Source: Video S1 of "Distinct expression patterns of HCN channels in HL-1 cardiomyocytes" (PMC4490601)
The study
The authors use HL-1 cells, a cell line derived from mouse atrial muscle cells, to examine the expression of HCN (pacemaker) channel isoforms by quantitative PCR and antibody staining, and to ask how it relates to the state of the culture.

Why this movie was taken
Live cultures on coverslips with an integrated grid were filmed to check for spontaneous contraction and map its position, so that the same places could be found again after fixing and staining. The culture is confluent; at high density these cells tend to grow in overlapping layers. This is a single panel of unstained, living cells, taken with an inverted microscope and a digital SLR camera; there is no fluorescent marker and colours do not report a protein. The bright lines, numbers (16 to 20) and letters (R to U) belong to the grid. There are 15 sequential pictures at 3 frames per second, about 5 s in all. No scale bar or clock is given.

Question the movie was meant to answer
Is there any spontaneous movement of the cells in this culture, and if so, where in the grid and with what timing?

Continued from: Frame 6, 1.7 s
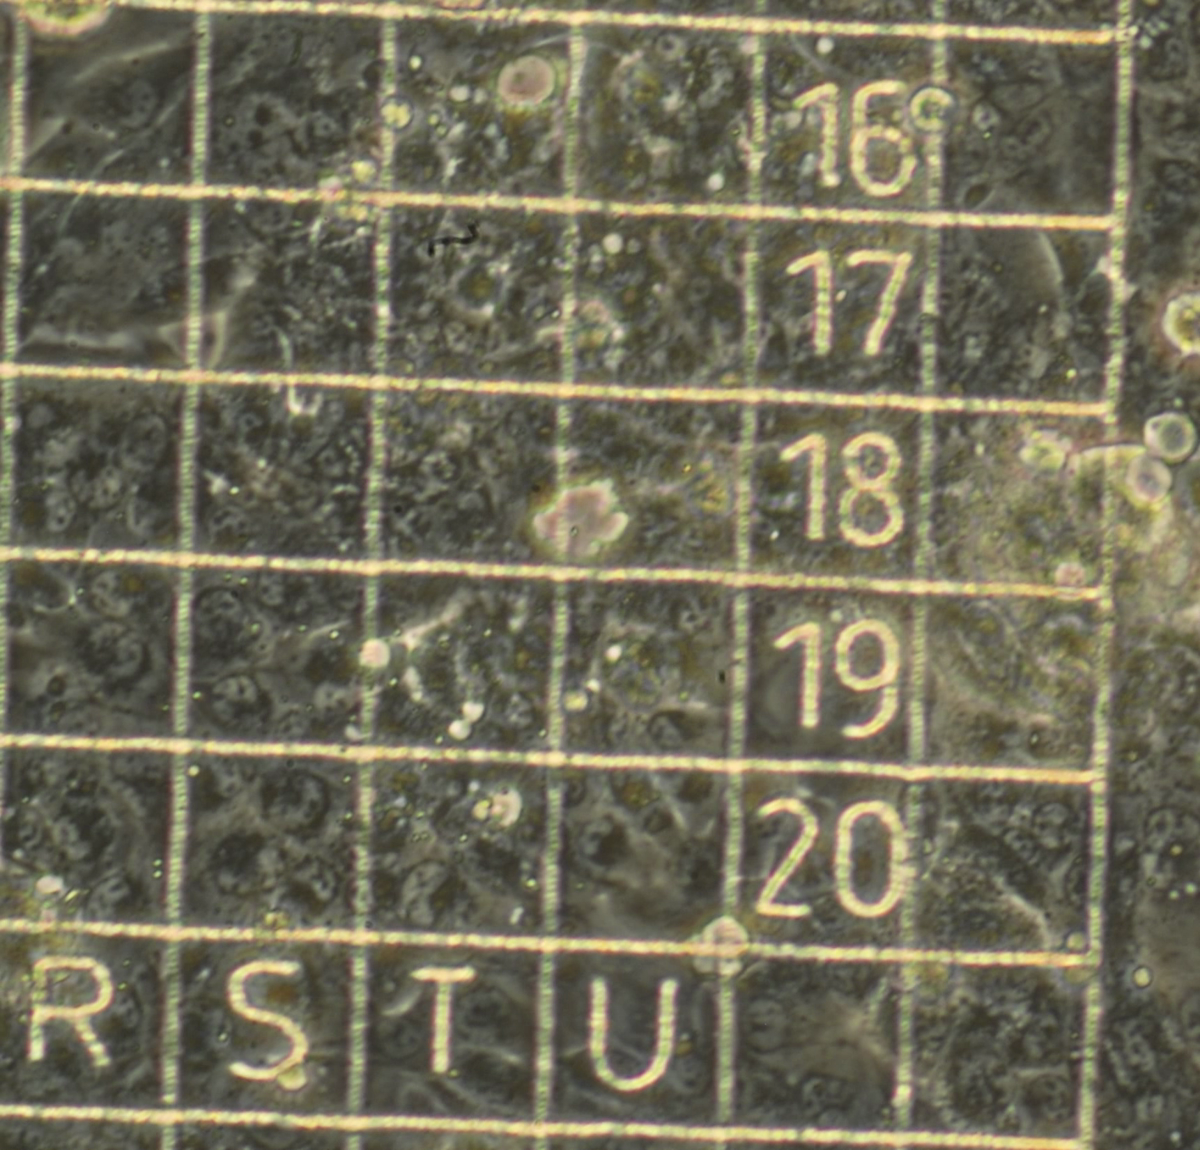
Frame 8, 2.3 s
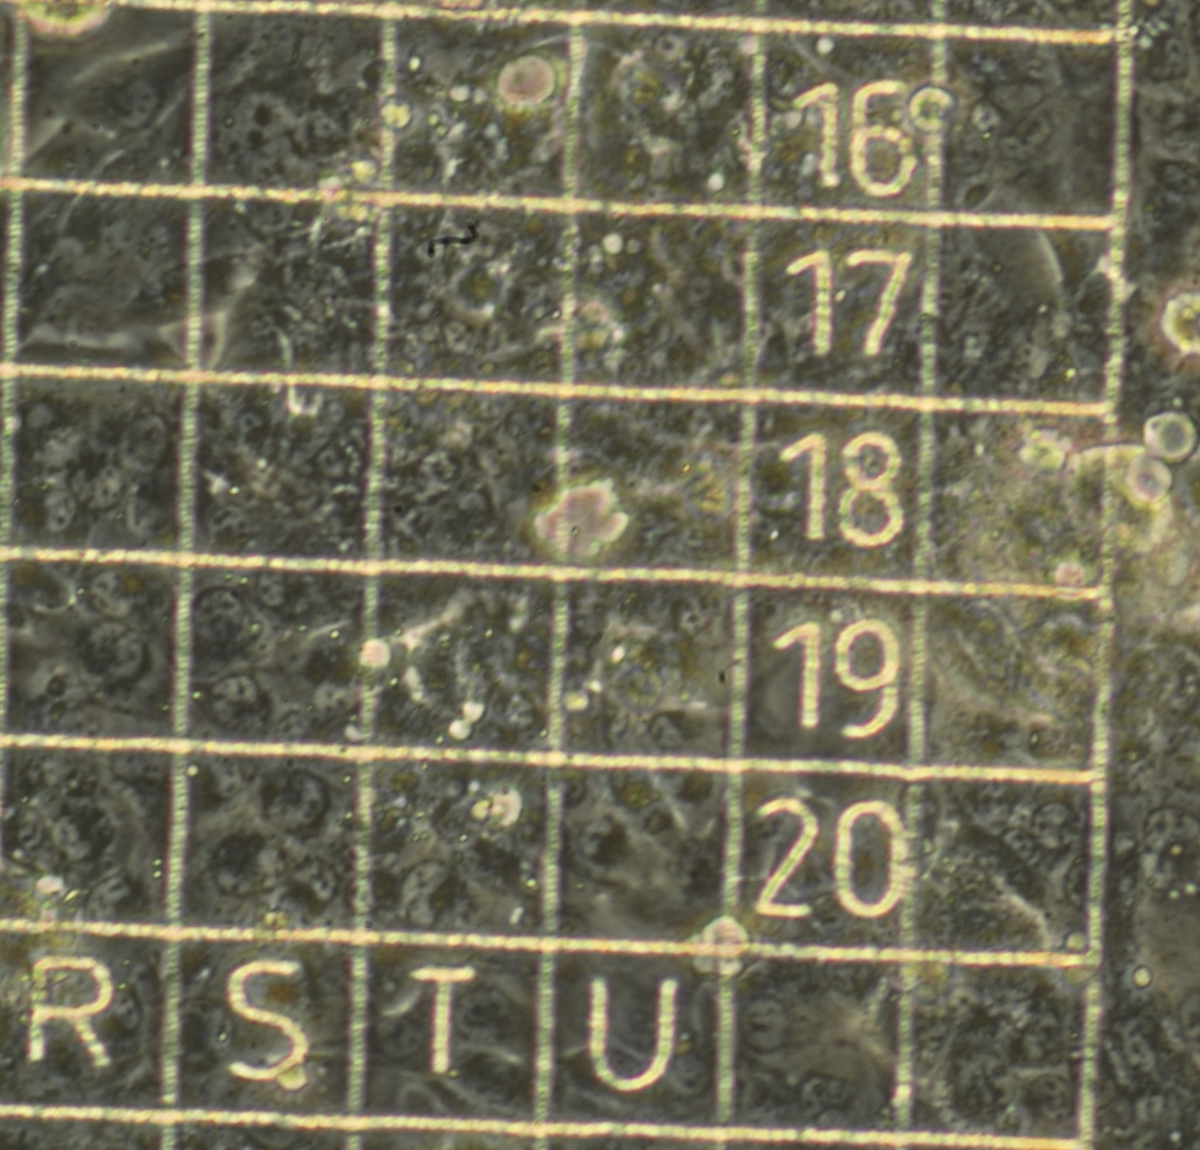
The muscle cells in U19 are shortening for a third time, after staying relaxed through 2.0 s. By 2.3 s the small refractile body has been pulled toward the row numbers again and looks drawn out as it did at 1.3 s, its neighbour about half as far. The cell texture between the body and the pale streak changed too, and the streak's end nearest the T/U line drew back slightly. The grid held still.

Tugs at 0.3, 1.3 and 2.3 s turn the hint of rhythm into a good case for spontaneous beating, apparently about once per second, though undersampling still allows a faster rate. HL-1 cells elsewhere fired spontaneously with a cycle of about 1.1 s (PMC13208127). Such regularity would fit a pacemaking cycle resetting after each beat, through membrane currents, calcium cycling or both; the movie cannot separate them or show whether the trigger arises in U19 or arrives from neighbours.

The two sides of U18 again drew together in the same frame, and T18, T19 and U17 moved with them. Faint movement in step also appears just beyond the grid's last line, where cells beside rows 16 and 17 move toward each other. The beat therefore involves several groups of cells, of which U19 moves most.

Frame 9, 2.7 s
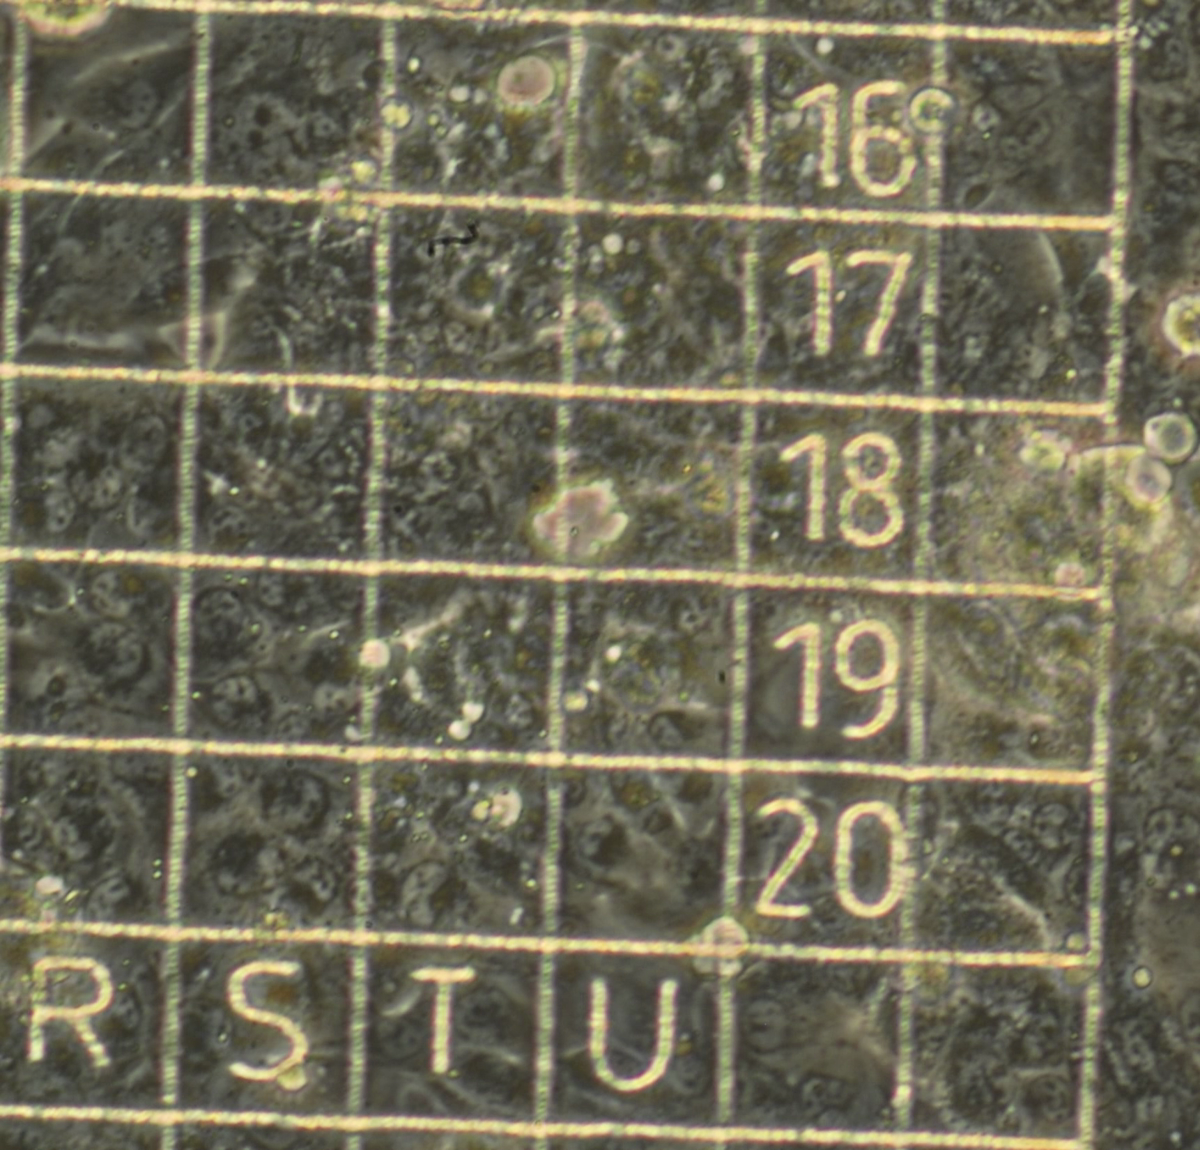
The muscle cells in U19 have relaxed for the third time. The small refractile body is back toward the T/U line and compact again, its neighbour has returned over about half that distance, and the pale streak reaches slightly further toward the T/U line, as after the second beat. The grid held still.

In all three cycles the pulled state appears in a single frame with relaxed frames on either side, so visible shortening lasts less than about 0.7 s. The body also returns close to the same place each time, as expected if it rides on anchored cells that recoil elastically once calcium is removed and cross-bridges detach; a loose particle would more likely wander.

If the rhythm holds, the membrane is probably drifting toward threshold again, and the next tug should show near 3.3 s. The cells of U18, T18, T19 and U17, and those just beyond the grid beside rows 16 and 17, went slack in the same frame. None of these groups outlasts the others by a visible amount, so at this frame rate they relax together.

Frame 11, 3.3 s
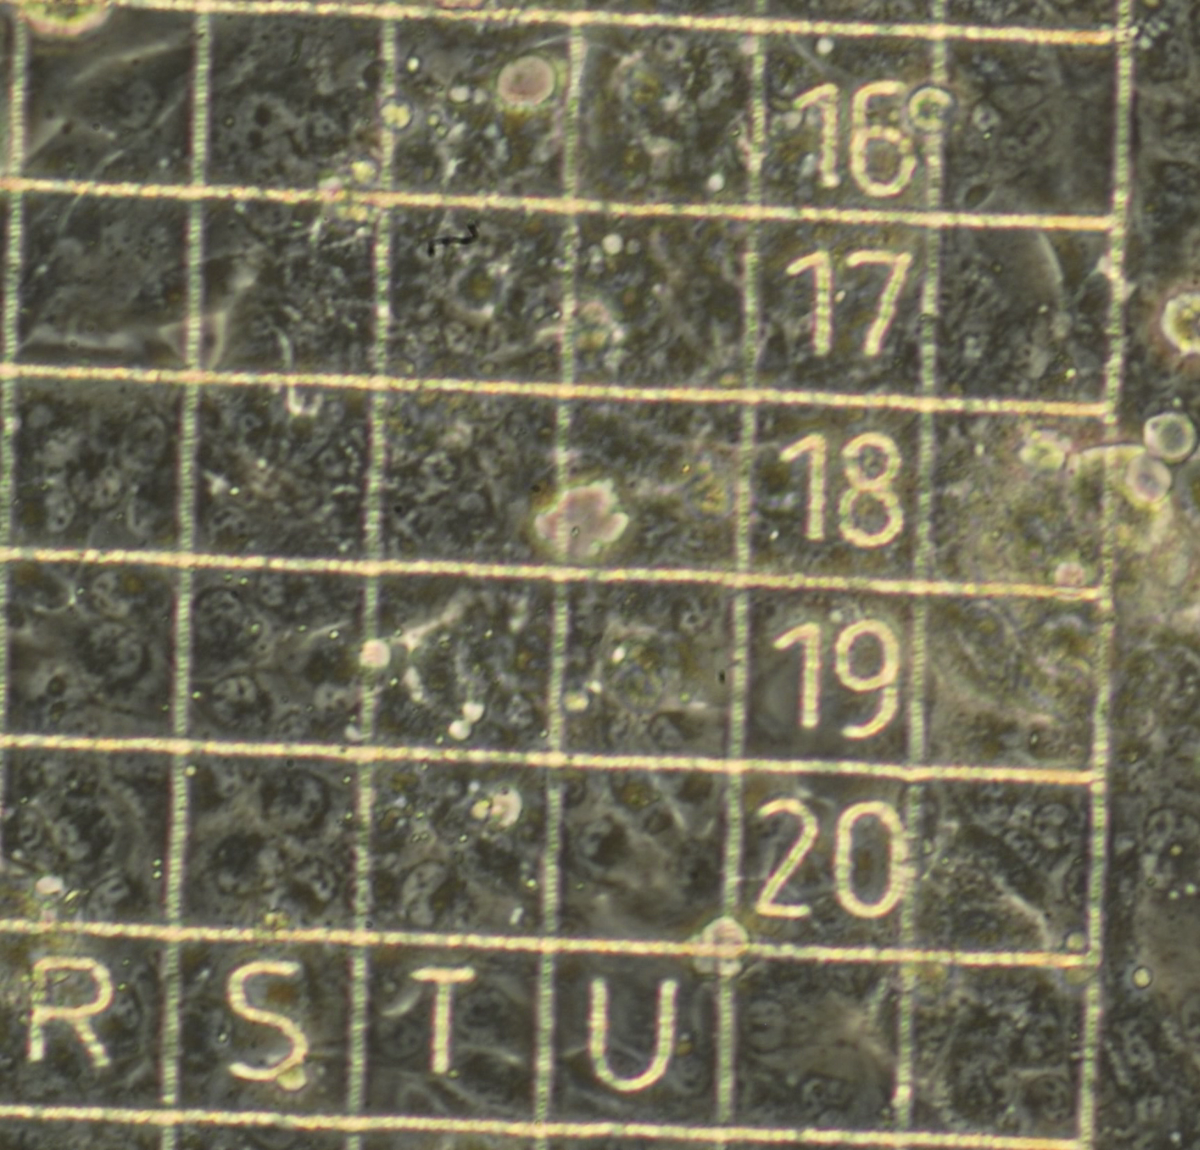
The muscle cells in U19 are shortening for a fourth time, on the beat the earlier rhythm predicted. They were still relaxed at 3.0 s. By 3.3 s the small refractile body has been pulled toward the row numbers and drawn out again, its neighbour has shifted about half as far, and the pale streak's end nearest the T/U line has pulled back slightly. The grid held still.

Tugs at 0.3, 1.3, 2.3 and 3.3 s give three equal intervals at this sampling. If no beats were missed, the mean cycle is about 1 s, within roughly 0.1 s; a rate near two per second would still look the same. The body's pull has grown with each tug, by nearly half since the first. Either the cells shorten more, or the camera catches each twitch at a slightly different point because the cycle is not exactly three frames long.

A loose particle would hardly keep such time, so spontaneous beating is now the best reading. U18 draws together again in step, and the cells beyond the grid beside rows 16 and 17 moved about twice as far as at 2.3 s or less. Such shared timing suggests one pacemaking process reaching several coupled groups.

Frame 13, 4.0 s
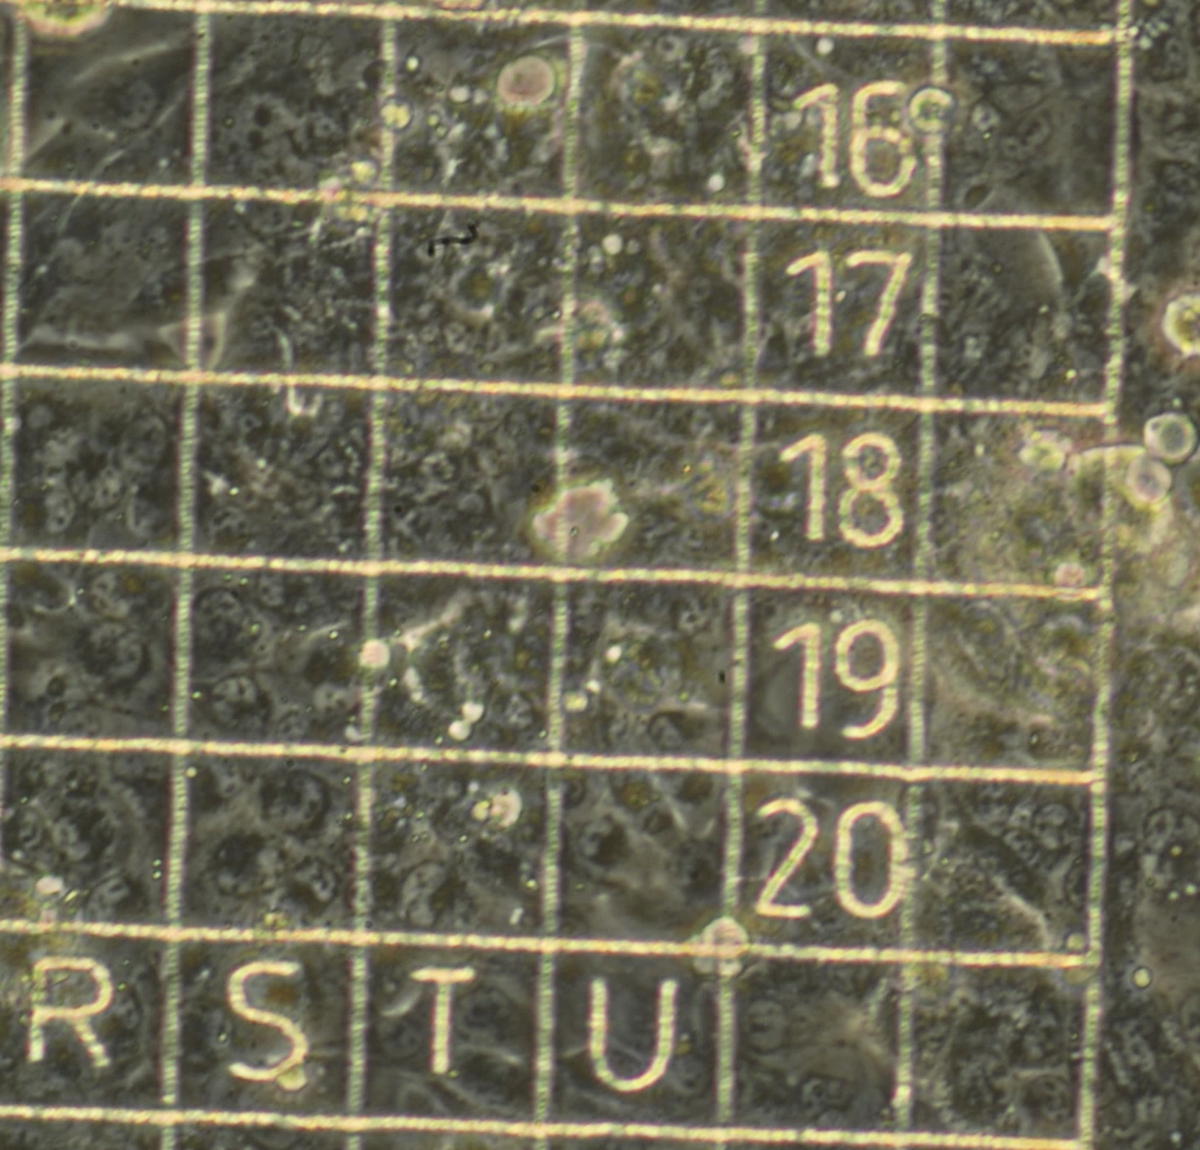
The muscle cells in U19 have finished their fourth contraction and are resting. By 3.7 s the small refractile body had returned toward the T/U line and become compact, its neighbour had come back about half as far, and the pale streak reached slightly further toward the T/U line again. Nothing further moved in the beating cells by 4.0 s, and the grid held still.

Two matching relaxed frames after each tug suggest that recoil is essentially complete within one frame interval, followed by a true mechanical rest. The resting phase probably hides electrical activity: with calcium low and myofilaments slack, the membrane may be drifting toward threshold. A rate of two beats per second remains possible, but each whole twitch would then have to fit within about a third of a second. In one contracting HL-1 clone the calcium transient alone took about 0.4 s to decay by 90% (PMC3938655), so about one per second is the simpler reading.

No delayed shortening appears in adjoining squares; those that moved at 3.3 s had recoiled by 3.7 s too. If the rhythm persists, U19 should tug again near 4.3 s.

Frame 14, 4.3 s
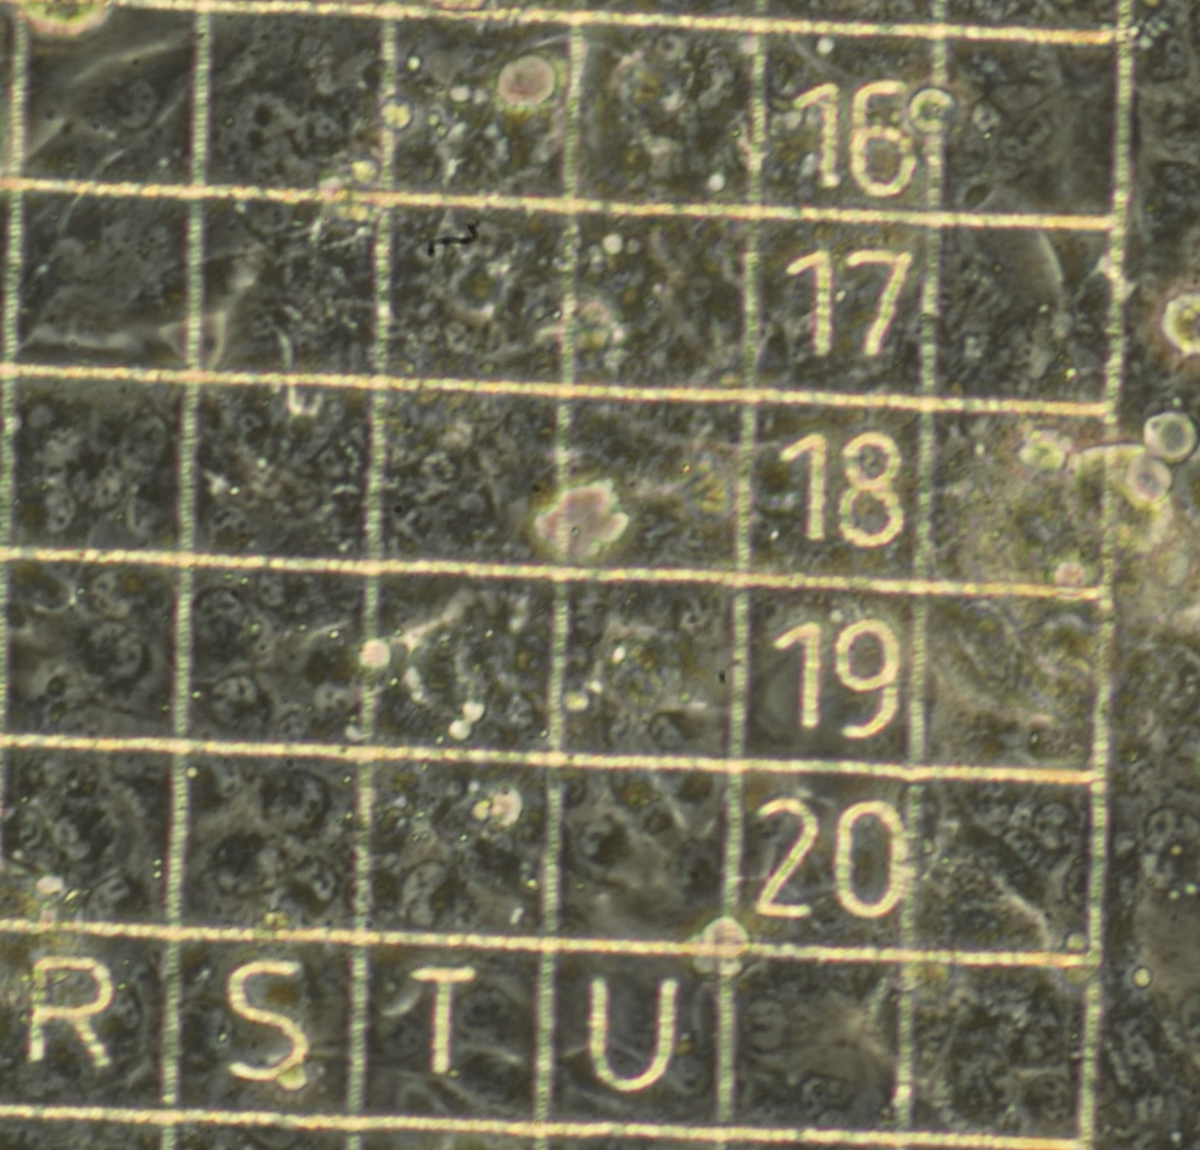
The muscle cells in U19 are shortening for a fifth time, on the predicted beat. The small refractile body has again been pulled toward the row numbers and drawn out, its neighbour has moved about half as far, and the end of the pale streak nearest the T/U line has drawn back slightly. The grid held still.

Five tugs now span four equal intervals, so the apparent cycle stays close to 1 s, though two beats per second is still not excluded. The direction of each pull is the same, as expected if aligned myofilaments and fixed adhesions set the axis. Its size is not: the body's pull matches that at 3.3 s but is nearly half as large again as the first. In the cells beyond the grid beside rows 16 and 17 the pull has grown several-fold since 0.3 s. A cycle slightly off three frames would let the camera catch each twitch at a shifting point, and a group contracting a little out of step with U19 would then change more. A real increase in calcium release or shortening is also possible.

The smaller movement of the neighbour, and of cells across the T/U line in T19, probably means that force fades there and those cells are passively dragged. In U18 the two sides move toward each other again, which points to active shortening there as well.

